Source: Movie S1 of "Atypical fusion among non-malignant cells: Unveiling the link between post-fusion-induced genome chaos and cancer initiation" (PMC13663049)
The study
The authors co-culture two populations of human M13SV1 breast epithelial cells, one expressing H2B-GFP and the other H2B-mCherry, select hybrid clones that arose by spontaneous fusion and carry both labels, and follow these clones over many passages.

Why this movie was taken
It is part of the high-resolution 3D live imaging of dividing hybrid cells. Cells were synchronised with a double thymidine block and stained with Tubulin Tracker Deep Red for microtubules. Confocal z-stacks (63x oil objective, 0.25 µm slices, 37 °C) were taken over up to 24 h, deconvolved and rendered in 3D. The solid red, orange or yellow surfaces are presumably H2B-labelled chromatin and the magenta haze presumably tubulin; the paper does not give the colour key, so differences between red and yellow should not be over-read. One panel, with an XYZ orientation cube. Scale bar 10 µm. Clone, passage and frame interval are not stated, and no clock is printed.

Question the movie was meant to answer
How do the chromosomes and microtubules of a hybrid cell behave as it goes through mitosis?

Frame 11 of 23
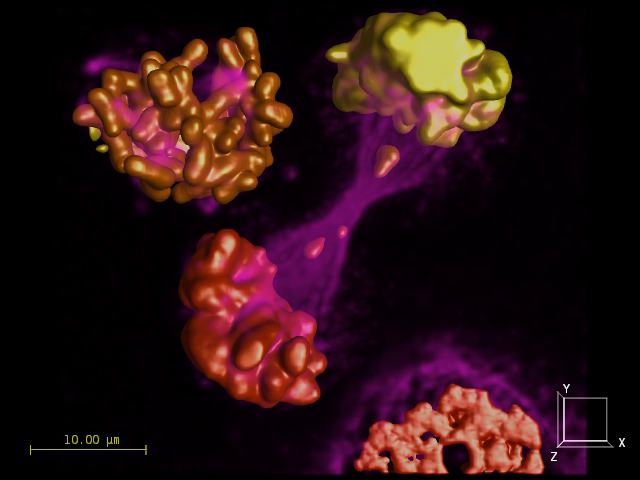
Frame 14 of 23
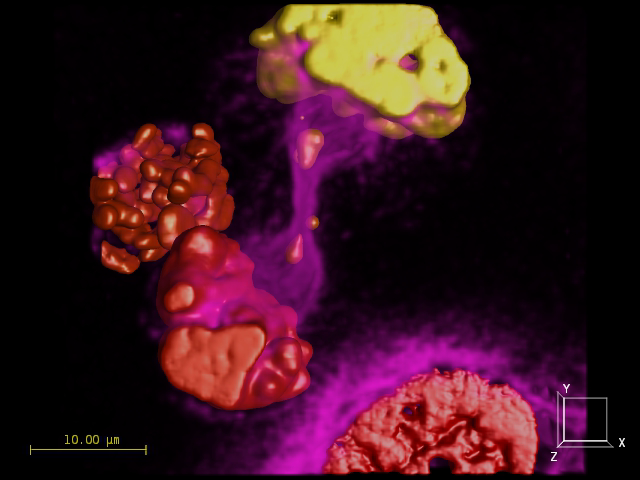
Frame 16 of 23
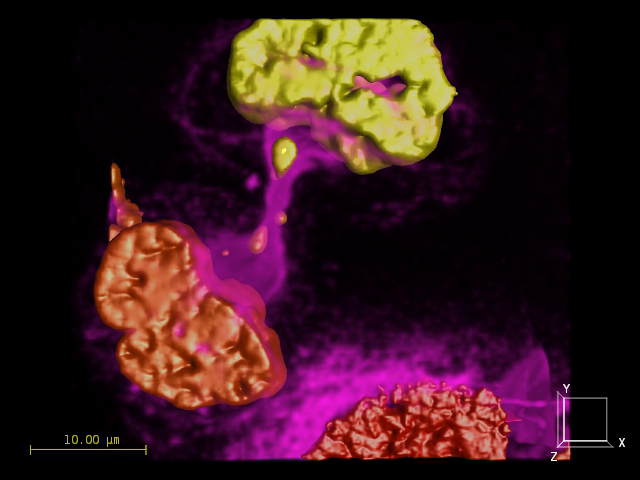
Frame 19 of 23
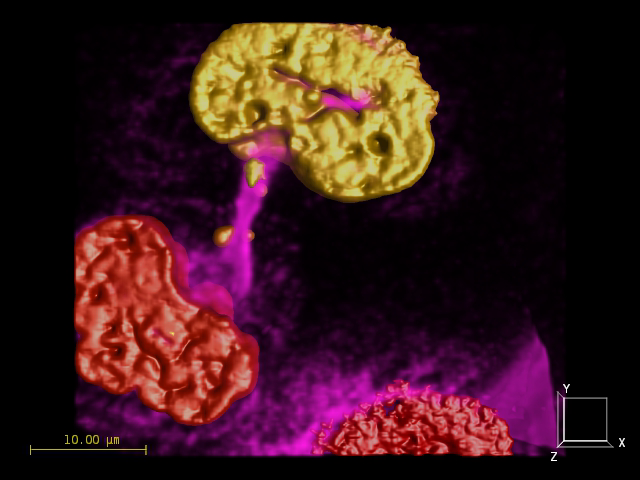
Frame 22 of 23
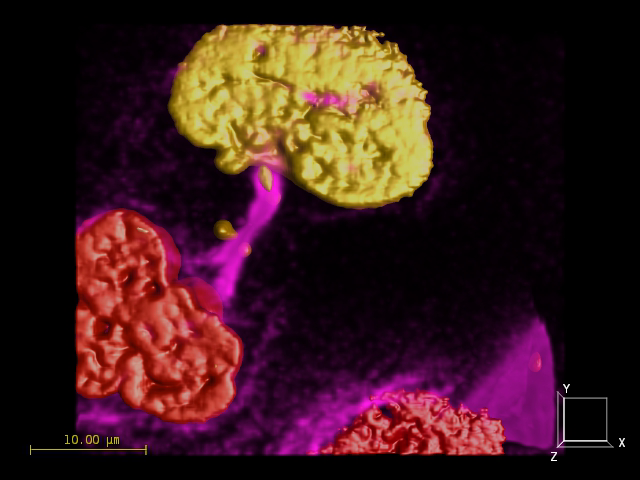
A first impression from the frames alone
Upper bridge body shrinks as a bleb emerges on the adjoining nucleus. Seen: the upper body is roughly 2 by 3 µm in frame 17 and a spindle roughly 1 by 2 µm by frames 20-22. A knob shows beside it from frame 18-19, and a rounded bleb appears on the upper nucleus at the bridge insertion by frames 20-22. The lower body does not shrink comparably, and the main upper nucleus widens, so a uniform threshold change is a poor explanation. Inference: chromatin may be flowing back into the upper nucleus along an unresolved thread, or the body is stretching, fragmenting or losing H2B. Established: chromatin bridges and lagging chromatin can be re-incorporated or become micronuclei. Late re-absorption along a bridge would change how many micronuclei hybrids are predicted to form.

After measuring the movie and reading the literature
Shrinking bridge chromatin: no proof of flow back
In one dividing cell a lump of chromatin between the daughters looks smaller over five time points, but the bulge and knob said to appear with it were already there and the lump lies close to the cut edge of the imaged volume, so the movie does not show DNA flowing back into the nucleus.

The tests that would decide this, raw H2B intensity, depth and a lowered threshold, cannot be run on a rendered movie. What follows concerns one body in one cell at five time points (frames 20/21 and 22/23 are duplicates).

Seen: a dividing hybrid cell leaves several chromatin bodies along its midbody bridge, and the upper one becomes smaller on screen. At a strict green threshold it covers 3.60 µm² in frame 17, 3.41 in 18, 1.76 in 19, 1.04 in 20 and 1.09 in 22. Both neighbours, the lower body and the bridge dot, end near their starting size, so a global display change is unlikely.

Seen, and against the first reader: the two companion events are not late. A small surface touches the body from frame 14 and appears to pass round its lower end to become the knob (linked by eye). The bleb is a lobe of the deeper nucleus, present from frame 16 under the flat cut face and later more exposed. One of the reader's own refuting conditions is met.

Inferred: a viewing effect is more likely than flow. The nucleus beside the body is cut by the stack limit from frame 11, an interphase nucleus enters through the front from frame 8, and the body comes in front of the tubulin at 16. In frame 18 it carries a flat patch of 114-132 px, against at most 53 on uncut chromatin; then it shrinks. This is one time point. Three measurements go the other way: the patches of 16-17 do not clearly exceed control, the shrunken body is not flat in 3 of 3 time points and regains tubulin tint, and the bright nuclear face does not grow over 16-19. The grey-level match I first relied on is not specific. I therefore lower clipping to 40%. The bridge may also roll: the dot gains tubulin cover while the lower body loses it. Local loss of H2B signal is possible; re-absorption I put at 12%.

In the only other movie that can test this, S3, small bodies beside a daughter nucleus persist without clear absorption.

The paper uses the movie as an example of lagging chromosomes and says nothing, in the passages read, of the fate of these bodies. Its main figures could not be opened. Buds and micronuclei from bridges are known, as are bridged chromosomes ending in one nucleus and occasional re-entry of micronuclei at mitosis. Nothing new is established, and I score it low.

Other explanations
A. Chromatin flows back into the upper nucleus. For: only this body shrinks, the gap to the nucleus closes by 19-22, the lobe grows more prominent. Against: no thread resolved, lobe and knob predate the drop, S3 bodies persist. Nuclear gain cannot be measured on a clipped surface. About 12%.
B. Local H2B loss, decondensation or stretching below threshold. For: expected in G1; S3 nuclear surfaces become perforated in frames 20-23. Against: 2 of 2 neighbours keep their size. About 18%.
C. Fragmentation releasing the knob. Against: knob present from frame 14. About 2%.
D. The bridge rolls or tilts, turning the body edge-on. For: knob passes from left to right, the dot gains tubulin cover (blue/red 0.26 at 18 to 0.61 at 22) while the lower body loses it (0.60 to 0.10). Against: length falls too. About 20%.
E. Cover by brightening tubulin (red 149 to 230 over frames 14-20) or by the nuclear lobe. Against: the knob stays visible under equal tubulin. About 6%.
F. Global threshold or display change. Against: stable neighbours. About 2%.

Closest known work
Nearest opened: PMC2851613 (passages), HeLa H2B-GFP time-lapse. Same: bridges and lagging chromatids give micronuclei; nuclear buds form from bridges or in interphase. Differs: hydroxyurea-treated; no measured shrinkage of a bridge body in passages read.
PMC4718638 (passages): bridges rarely break in anaphase; bridged chromosomes can end in one nucleus or a micronucleus, or leave misshapen nuclei. Differs: k-fibre length in anaphase, not late flow.
PMC7502055 (passages): a minority of micronuclei re-enter the nucleus during mitosis, most persist. Differs: micronuclei, inferred by counting across mitosis.
PMC12528419 (passages): nuclei on intact chromatin bridges are distorted under tension near the bridge base. Same: nuclear shape at the base. Differs: no re-absorption in passages read.
Left as new: nothing established; late drainage of one bridge body would be the only addition and is untested.

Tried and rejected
Uniform threshold change (2 of 2 neighbours stable). Tubulin masking as sole cause (knob visible under it). Knob as late fragment; bleb as late event. Colour match as proof of a cut: withdrawn after a left-cell chromosome gave the same value. My first control limit of 33 px: raised to 53; larger "patches" of 665 and 406 px in frames 9-10 are tubulin haze (RGB 88,8,79), not chromatin. Lower-edge profile of the nucleus and interphase nucleus area after frame 14: unusable masks. Red/yellow hue not interpreted.

